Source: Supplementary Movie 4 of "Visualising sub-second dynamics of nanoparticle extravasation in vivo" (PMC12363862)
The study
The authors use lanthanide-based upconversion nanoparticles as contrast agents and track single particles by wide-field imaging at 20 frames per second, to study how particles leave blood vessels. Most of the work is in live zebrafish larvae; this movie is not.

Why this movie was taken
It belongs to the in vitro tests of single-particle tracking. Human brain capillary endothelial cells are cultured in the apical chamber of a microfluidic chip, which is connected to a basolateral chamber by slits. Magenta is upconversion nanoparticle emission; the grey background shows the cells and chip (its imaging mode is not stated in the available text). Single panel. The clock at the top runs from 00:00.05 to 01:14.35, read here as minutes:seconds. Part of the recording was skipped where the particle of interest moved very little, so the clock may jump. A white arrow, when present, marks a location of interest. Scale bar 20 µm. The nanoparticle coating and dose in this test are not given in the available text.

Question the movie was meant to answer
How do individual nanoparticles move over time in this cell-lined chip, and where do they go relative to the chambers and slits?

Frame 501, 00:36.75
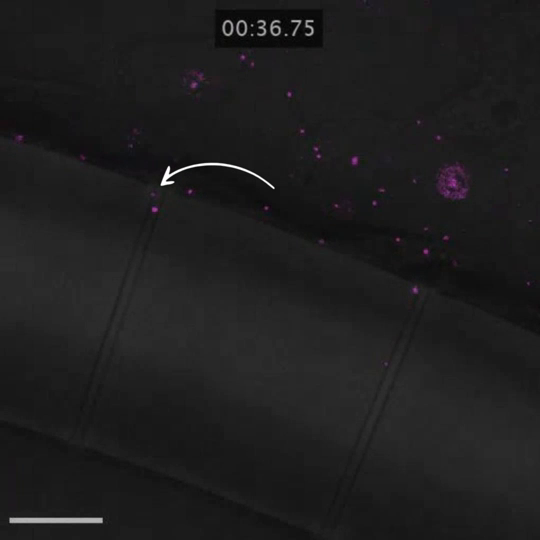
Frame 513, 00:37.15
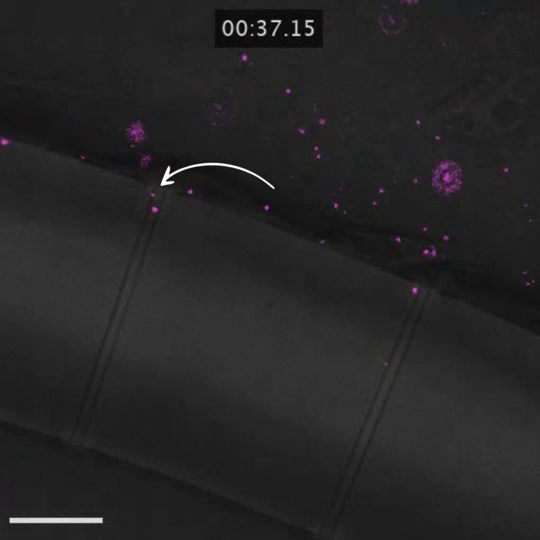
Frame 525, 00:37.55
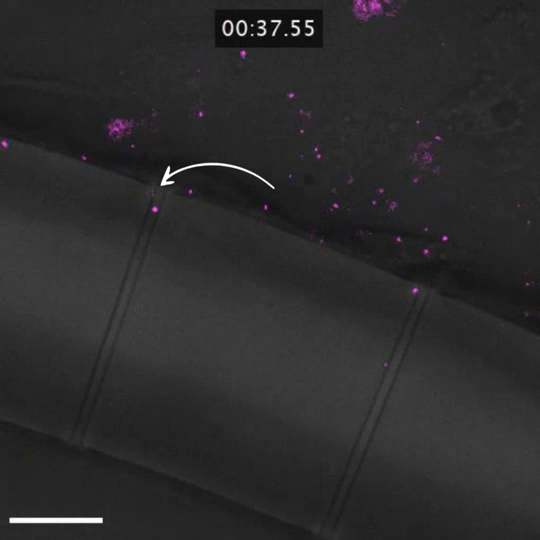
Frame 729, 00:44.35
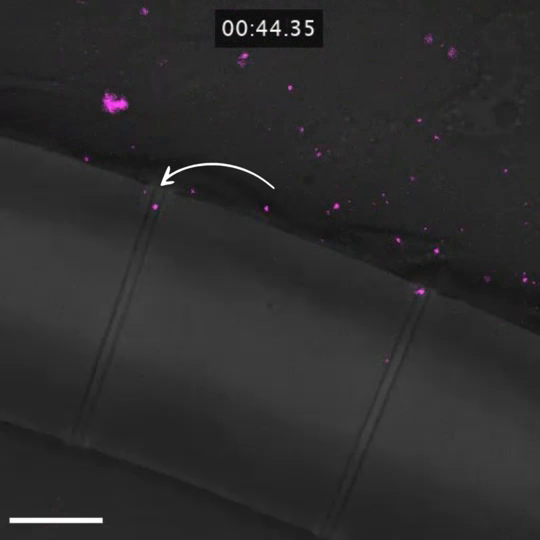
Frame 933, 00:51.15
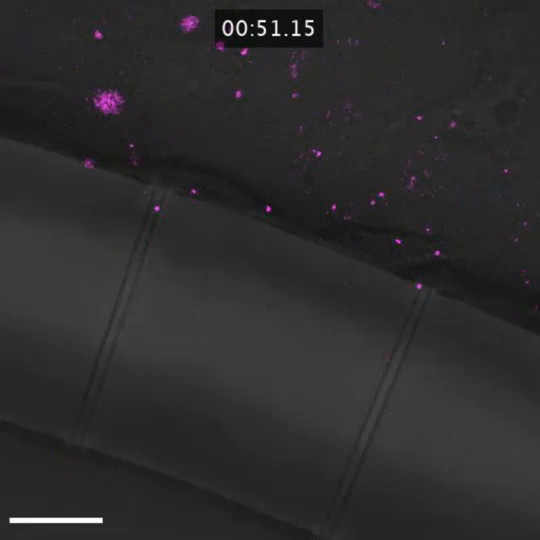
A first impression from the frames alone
The spot called fixed in the second shaft seems to creep back toward the apical mouth. Seen: read by eye from the full frames, this spot keeps its place from about 00:01.5 to 00:37, then by about 01:08 lies roughly 1–1.5 µm nearer the mouth, displaced along the shaft axis. It also becomes more consistently visible. The bright particle's far-edge site at the same slit returns to the same position within about a pixel (0.3 µm) at 00:13.65 and 01:14.35, which argues against stage drift. Inference: about 40 nm/s along the shaft is not expected of a particle glued to chip material. Known: actin retrograde flow in cell protrusions is of order µm per minute. A thin endothelial process reaching down the slit and carrying the particle back toward the cell body would fit, and would mean that cells invade this slit. The shift is only a few pixels, so it needs raw data.

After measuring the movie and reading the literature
A nanoparticle in a slit shifts toward cells
One nanoparticle lying against the wall of a narrow slit in a cell-lined chip looked still for about 38 seconds and then shifted about one and a half micrometres along the slit toward the cells, with pauses and a partial retreat; whether anything pulled it is untested, and its direction could still be chance.

One particle in the one chip movie shows this, so everything below rests on n = 1. The tests that would settle the cause (a membrane or actin label, an inhibitor, a cell-free chip) cannot be run here. The test of direction that could be run came out short of significance.

The displacement is real. The spot at the wall of the second slit keeps its place within about 0.2 µm in the shown frames up to 38 seconds; 14.6-35.5 s is cut. By the end it lies 1.6 µm nearer the cell chamber. From frame 540 it moves 1.49 µm along the slit and 0.11 µm across, and its track lies 1 degree from the slit axis.

Drift is unlikely. The grey background behaves like a still, so the walls cannot report drift. A particle at the same slit's mouth moves at most 0.02 µm per axis during the second half of the shift. For the first half the control is 12 spots on or near the cells, and removing their common motion leaves 1.42 µm. Constant spot width argues against defocus.

It is not a steady creep. The particle steps, retreats about 0.3 µm, steps again and stops. Random signs on its steps give as large a shift with p = 0.08 to 0.09, while an added steady creep of 40 nm/s on the fixed particle is found with p = 0.003. A slow random walk along a line is therefore not excluded.

What holds it to that line is inferred. It is roughly 180 times less mobile than a free particle and moves about as far in 20 seconds as seven cell spots. Supplementary Fig. 9a shows membrane-stained lines across several slits in separate fixed chips, uncommented in the text read. That makes a cell process in a slit plausible, though stained debris could look similar. No process is visible in this slit, and the spot images 0.4-0.6 µm outside the wall line, so a seam or wall layer is possible. The mean rate, about 2.4 µm/min, matches virus carriage along cell protrusions, 2.2±0.8 µm/min (PMC2518865), but this match was found afterwards and ignores the pauses.

I put attachment to cell material at 45%, a cell-free slow random walk at 40%, and true carriage toward the cells at about 20%. Carriage along protrusions is well known; only the chip setting would be new.

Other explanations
1. Weakly adherent particle making a slow one-dimensional random walk along the wall or a seam, no cell: 40%. For: low mobility, axis confinement, retreat, p = 0.08, position just outside the wall line, whereas the slit-1 particle runs mainly inside its lumen (0.33-1.98 of a 2.37 µm gap). Against: still before 38 s in the shown frames, then moving. 
2. Fluid or pressure change moving a tethered particle: 10%. For: pumped chip, axial motion. Against: step correlation with the slit-1 particle 0.14 (n=25), which moves net away from its mouth. 
3. Stage or overlay drift: 2%. Against: far-edge particle fixed in the second half, no common mode in 12 spots. 
4. Defocus or codec artefact: about 3%. For: brightness follows position and focus changed. Against: width stays 1.27-1.46 px while the shift is 7.5 px; luma, magenta and averages agree. 
5. A second particle replacing the first, at 44-50 s when very dim or in the skipped 21 s: not excluded; the rest of the kymograph is continuous.

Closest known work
Nearest, PMC2518865 (passages opened): single HPV-16 pseudoviruses move along HeLa filopodia and retraction fibres to the cell body at 2.2±0.8 µm/min (n=242) by actin retrograde flow; near one-dimensional diffusion along protrusions is also described. Same: speed scale and a one-dimensional path. Differs: protrusions imaged, drugs tested. Left as new: only the setting, a particle in a chip slit, n=1 and unproven. 
PMC2535565 (passages opened): retrograde flow 0.5-7 µm/min in lamellipodia, 0.05-2.5 in lamella; no slit. 
PMC6412509 (passages opened): myoblasts extend into PDMS channels; 2±0.4% cross 3 µm channels in 24 h; no nanoparticles. 
PMC5299216 (abstract only): beads carried rearward on lamellipodia by actin polymerisation. 
PMC12363862 (source, passages opened): slow directed motion in vivo.

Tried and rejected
Wall registration as drift control: rejected, the background behaves as a still. First wall fit of slit 2 was poor (residual 2.1 px), redone locally. Magenta-only tracking gave few early points; luma used. Common-mode drift, widening and coupling to the slit-1 particle did not explain the shift. Directed creep was tested against random signs and not established, with a working positive control. Straightness as a special feature: rejected, cell spots are as straight. Searches for endothelial processes in barrier-chip slits and nanoparticle transport on endothelial protrusions gave no direct match.

